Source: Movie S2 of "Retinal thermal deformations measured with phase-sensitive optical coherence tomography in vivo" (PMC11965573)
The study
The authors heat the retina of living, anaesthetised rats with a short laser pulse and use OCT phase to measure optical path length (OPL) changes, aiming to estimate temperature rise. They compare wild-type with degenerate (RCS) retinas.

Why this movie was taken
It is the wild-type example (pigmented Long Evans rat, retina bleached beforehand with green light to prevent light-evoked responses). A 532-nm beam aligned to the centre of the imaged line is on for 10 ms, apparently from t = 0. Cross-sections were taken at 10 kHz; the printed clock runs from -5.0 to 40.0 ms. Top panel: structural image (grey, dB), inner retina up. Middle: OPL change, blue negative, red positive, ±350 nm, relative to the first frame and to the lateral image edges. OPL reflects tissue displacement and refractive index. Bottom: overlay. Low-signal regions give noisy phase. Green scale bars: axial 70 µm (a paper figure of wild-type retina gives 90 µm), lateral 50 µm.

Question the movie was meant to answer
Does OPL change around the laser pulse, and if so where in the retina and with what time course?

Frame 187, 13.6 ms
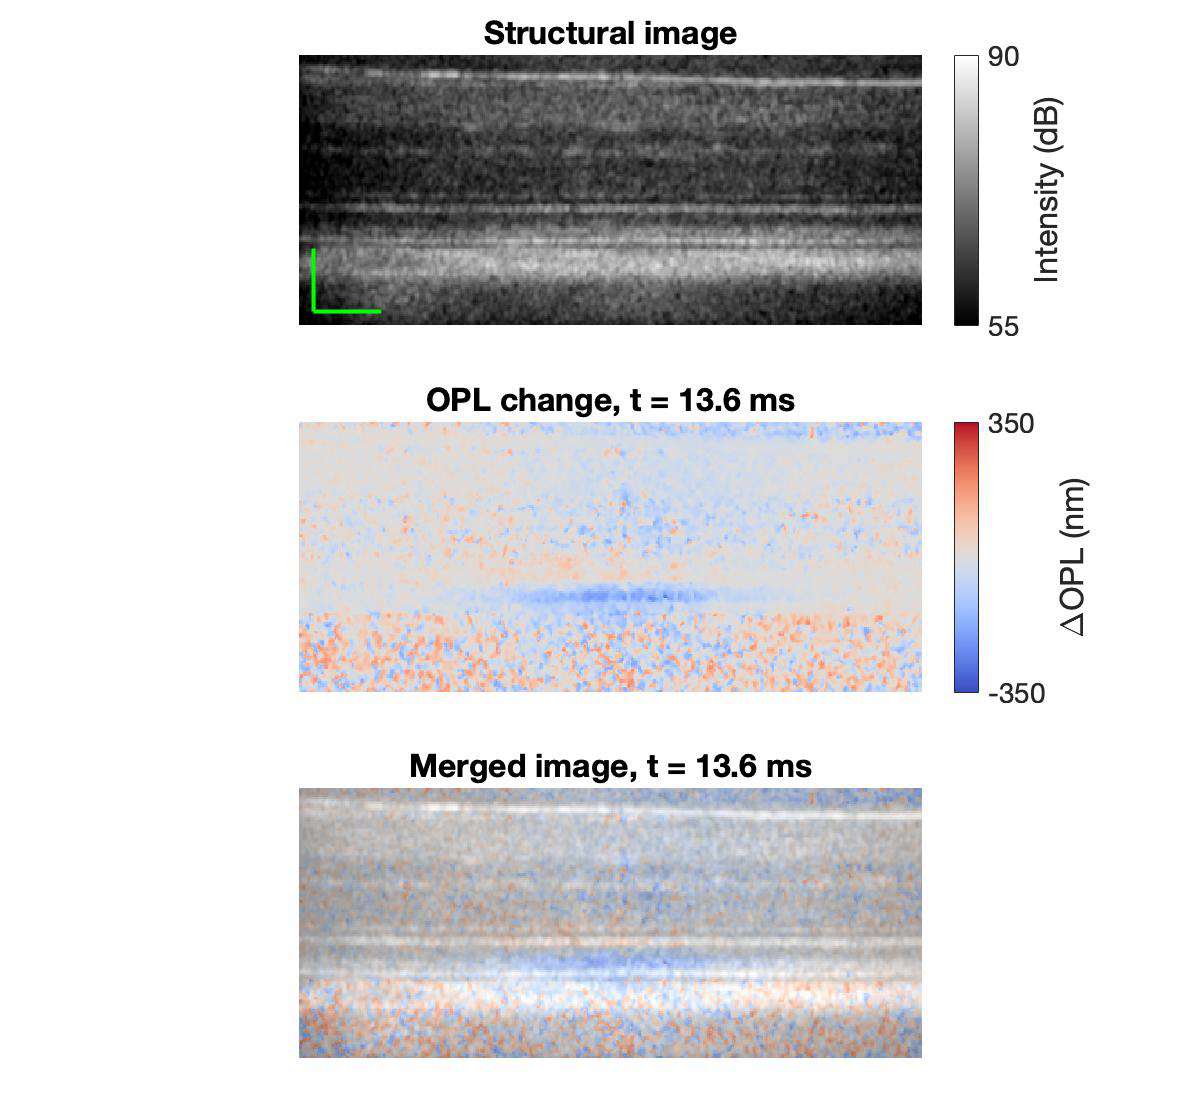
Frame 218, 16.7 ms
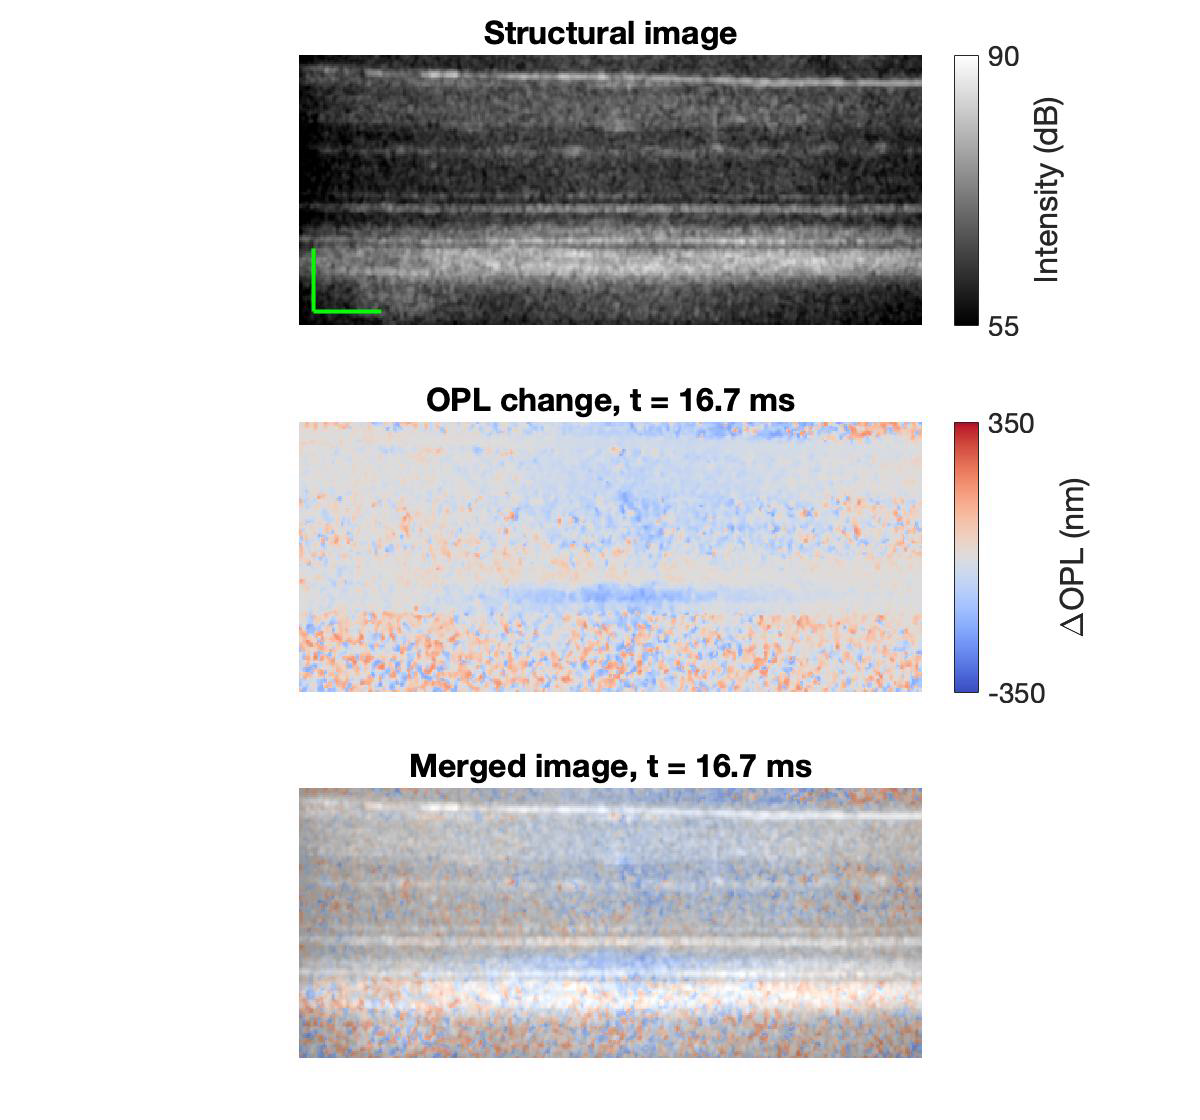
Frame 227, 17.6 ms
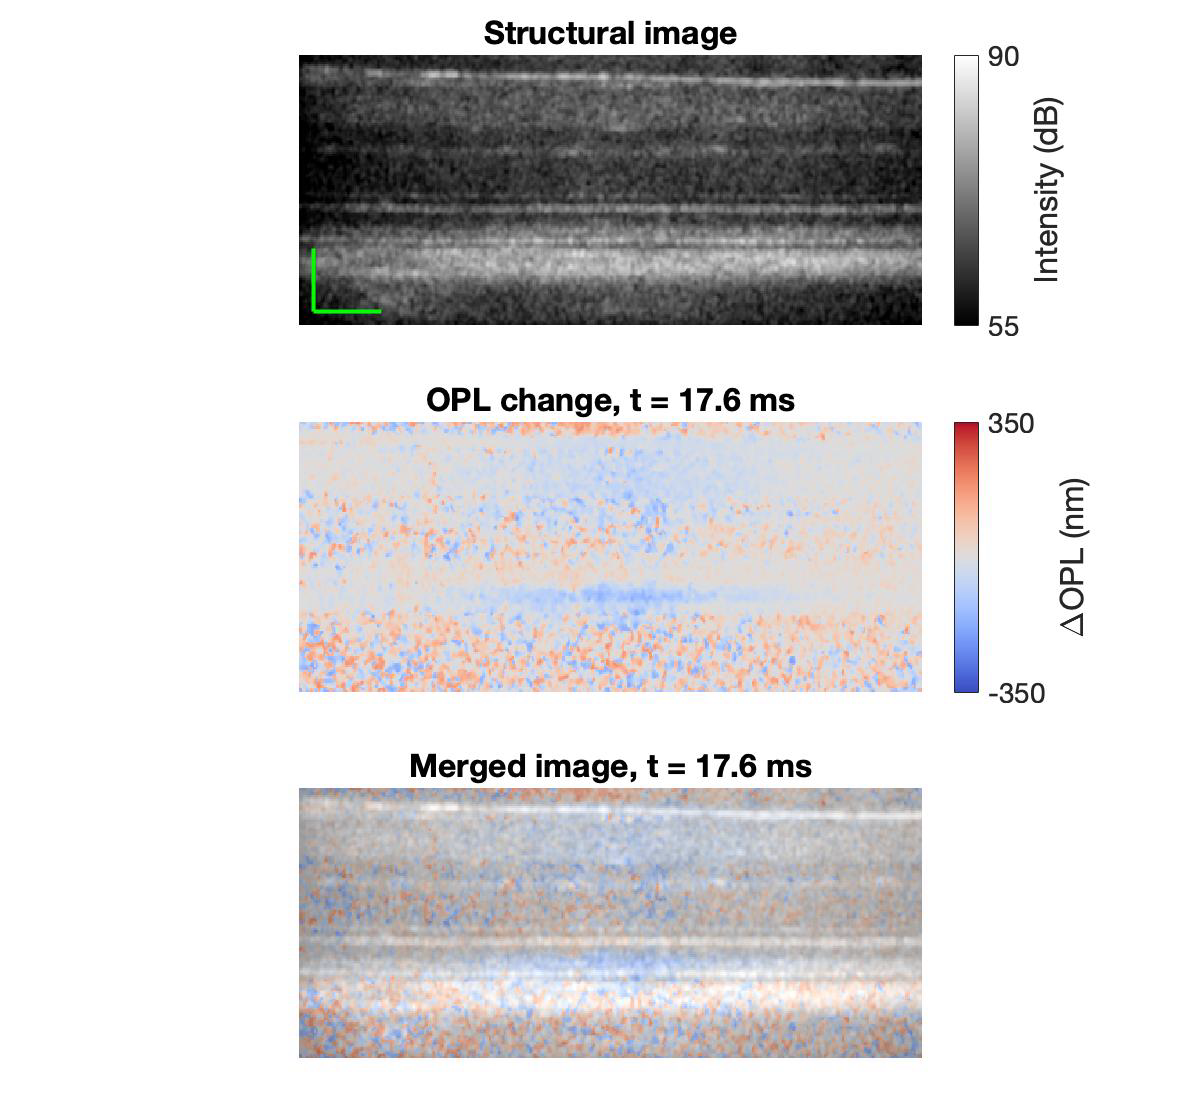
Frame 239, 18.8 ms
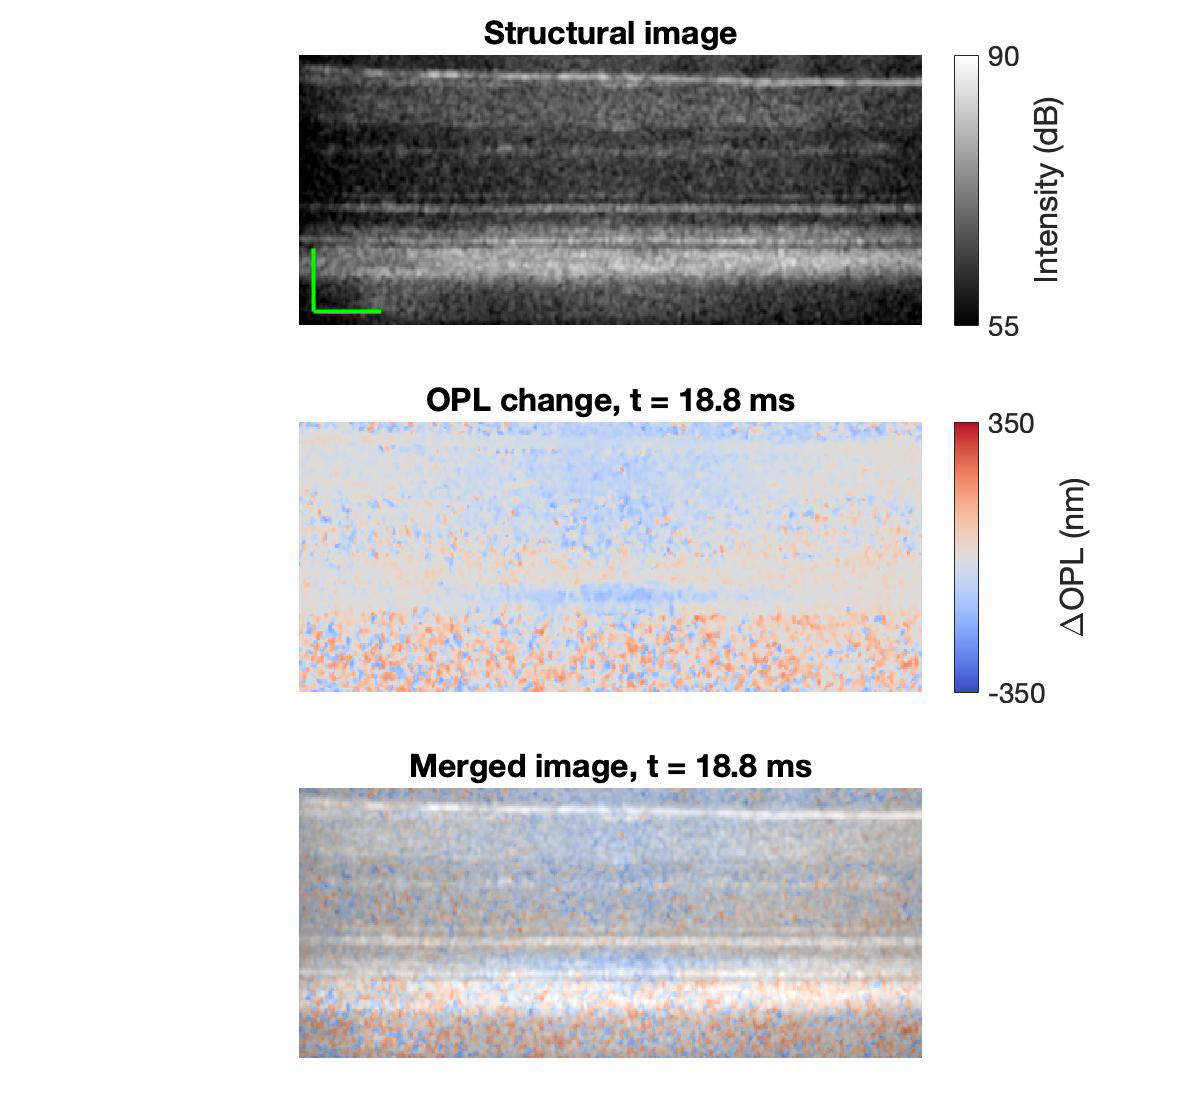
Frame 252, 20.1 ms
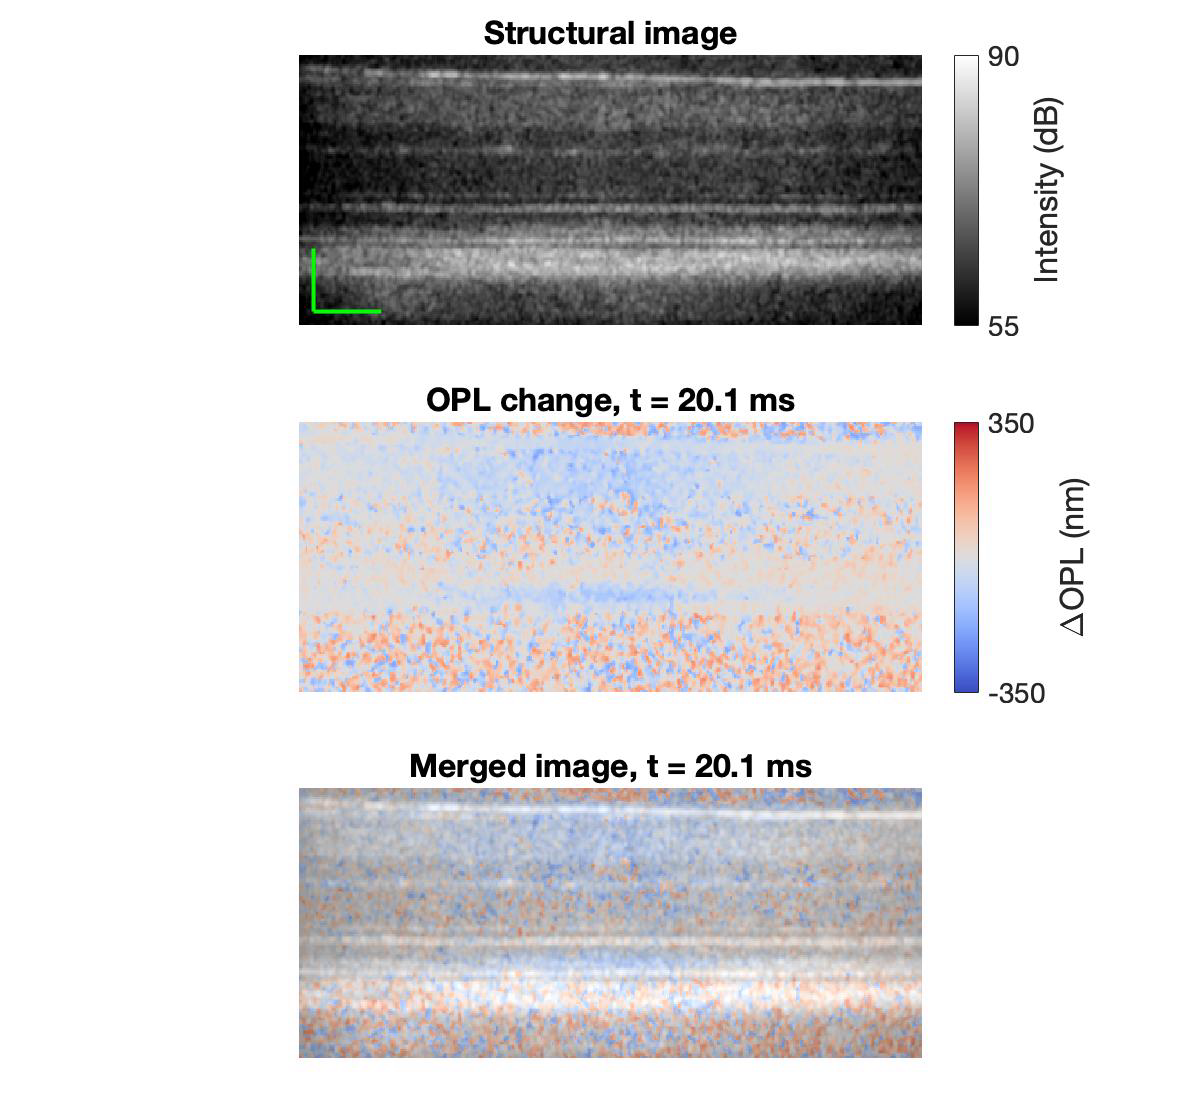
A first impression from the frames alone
Delayed second shift of the inner retina, peaking about 13 ms after laser-off. Seen: after nearly relaxing at 12 ms, the inner plexiform layer shifts again to 80-90 nm at 23-25 ms and is still 55-65 nm at 40 ms. The inner/outer segment junction stays near zero or positive. At 16.7 ms the nerve-fibre boundary moved about 30 nm against about 50 nm in the plexiform layer, so rigid pushing from below does not explain all of it: path within the inner retina may also shorten. Candidates (inference): delayed warming of photoreceptor nuclei, slow elastic or fluid relaxation, or a physiological response. A fast temperature step can depolarise membranes in other preparations, and some pigment may have escaped bleaching, so a synaptically delayed swelling or osmotic change is conceivable. Notes on the companion degenerate retina report no comparable delay, which fits any mechanism needing photoreceptors. Slow non-uniform motion remains possible in one recording.

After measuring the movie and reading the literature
Inner retina keeps shifting after laser switches off
In one recording of one normal rat retina warmed by a 10-ms laser pulse, the inner layers move away from the photoreceptors mainly as the pulse ends, stay displaced by about 55-65 nm until about 28 ms and then partly return; a model of spreading heat predicts the direction and rough timing but only about a third of the size.

Said first: this is one pulse in one wild-type retina. No sham, repeat or post-mortem record exists, so the cause is untested.

The movement itself is there. Decoded from the colour bar, the lower inner plexiform layer above the beam goes from -38 nm at laser-off to -15 at 12 ms, then to between -81 and -87 at 24-25 ms, and is still -57 at 39.5 ms, while the inner/outer segment junction stays within about 20 nm of zero.

The raw trace mixes a swing shared by all depths, an edge step of about 15 nm at 18-20 ms, and a difference between layers. Subtracting the junction column by column and then the flanks gives +18 nm at 5 ms, near zero at 9.5, -54 at 16, a plateau near -60 to 28 ms and -27 at 39 ms. All 80 central columns and 10 of 10 row pairs show it, falling to zero at the reference edges. It is therefore one slow movement starting around laser-off, rather than a separate event at 24 ms. Most is lengthening between the junction and the outer plexiform layer; the inner retina shortens by only 20-30 nm.

Motion remains a live rival: after 12 ms the difference correlates with residual axial shift (-0.58; -0.26 with slow trends removed).

Passive heat is the leading candidate. A model from the paper's parameters, untuned, gives the right sign, a zero crossing near 10 ms, a maximum at 16-18 ms and partial recovery. It fails on size (20 against 60 nm), plateau length, width and the second absolute rise. Viscous or fluid delay could add to it. A physiological response is possible but not needed: a 10-ms latency coincides with laser-off, and published light responses are smaller or much slower.

The degenerate retina, one movie, shows no second rise, but its inner retina dips 27 nm relative to Bruch's membrane at 20 ms, so a weak late excess may exist without photoreceptors.

The paper calls changes above the junction negligible and shows no late inner-retina trace in any figure or supplement opened. Its inner-retina maximum of -15 to -42 nm is below the -76 nm this movie reaches at 22.8 ms. Post-laser reversing displacements are known from excised pig retina. What is left as new is narrow: in this recording, confinement to the photoreceptors holds during the pulse and less well after it. Repeated pulses with sham trials and a longer pulse would decide.

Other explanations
1. Depth-dependent eye or tissue motion, or registration error (about 27% as main cause). For: one recording; motion event at 18-20 ms; correlation of the difference with residual image shift (-0.58 axial, +0.48 lateral after 12 ms), though both are slow traces and trends inflate this; drifting right flank (-27 nm at 39 ms), left-right asymmetry; 5-ms baseline. Against: motion common to all depths cancels in the difference (the authors' tilt correction is one linear function for all depths); the change is beam-centred in 80 of 80 columns and reaches -54 nm by 16 ms, before the event. A pulsating small vessel at the centre is weakened because columns outside its stripe show it.
2. Visco- or poroelastic relaxation added to heat (within the leading class): would explain the longer plateau; untested.
3. Response of neurons or glia to heat or residual light (about 10%). For: a 10-ms latency is possible, but it coincides with laser-off, so this movie cannot separate them; absent second rise in RCS. Against: bleached retina; most lengthening lies across photoreceptor nuclei and OPL; human IPL light signals are about 10-25 nm; rat rod signals peak at hundreds of ms or later.
4. Colour-map or phase-wrap artefact (<3%): under 0.2% of decoded values exceed 200 nm.
RCS contrast, one movie: IPL minus upper reflective layer goes +72 nm at 9.5 ms to +1 at 24. IPL minus the Bruch's-membrane region goes to -27 nm at 20 ms, so a weak late excess is not wholly absent without photoreceptors; this goes against a strict photoreceptor requirement.

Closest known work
PMC11965573 (source, opened): nearest. Same recording and thermoelastic framework; its parameters predict, in my calculation, a smaller late difference. New here: the post-pulse inner-retina time course, neither plotted nor discussed.
PMC4894600 (opened by passages): ex vivo pig retina, 532-nm photocoagulation of 25-200 ms, displacement during and after irradiation, including reversal from expansion to constriction and, in some spots, the opposite lateral order. Delayed or reversing post-laser displacement is thus known in kind; it differs in micrometre-scale method, 80 frames/s, stronger and longer irradiation and excised tissue.
PMC9198552 (opened by passages): human IPL light responses of about 10-25 nm.
PMC11186825 (opened by passages): rat rod and subretinal light responses, far slower.
PMC5788978 (search abstract only): tree-shrew inner-retina contrast responses to light.
Goetz 2018 and Veysset 2023, the authors' earlier thermal papers, were not found by search and are unchecked.

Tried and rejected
Raw central average alone: contaminated by the edge step. Raw IPL centre as proof of beam locking: it sits at columns 175-200 before about 17 ms, off the beam; IS/OS subtraction moves it to 165-171 from 12 ms and 154-167 at 18-26 ms. Residual image shift: correlates with the signal, so motion cannot be dismissed. Model variants (softer cilium layer with Poisson ratio 0.49, two- and threefold expansion, 45-um spot) did not match size and timing together; the model leaves out viscosity, fluid flow and the measured laser time profile and approximates the absorbed-energy split. Exponential onset fit (7.2 ms): amplitude and time constant poorly constrained. First decoding of the RCS movie used the wrong panel geometry, replaced in a check. Not runnable: sham, repeat, longer pulse, post-mortem, blockers, a second wild-type time course.

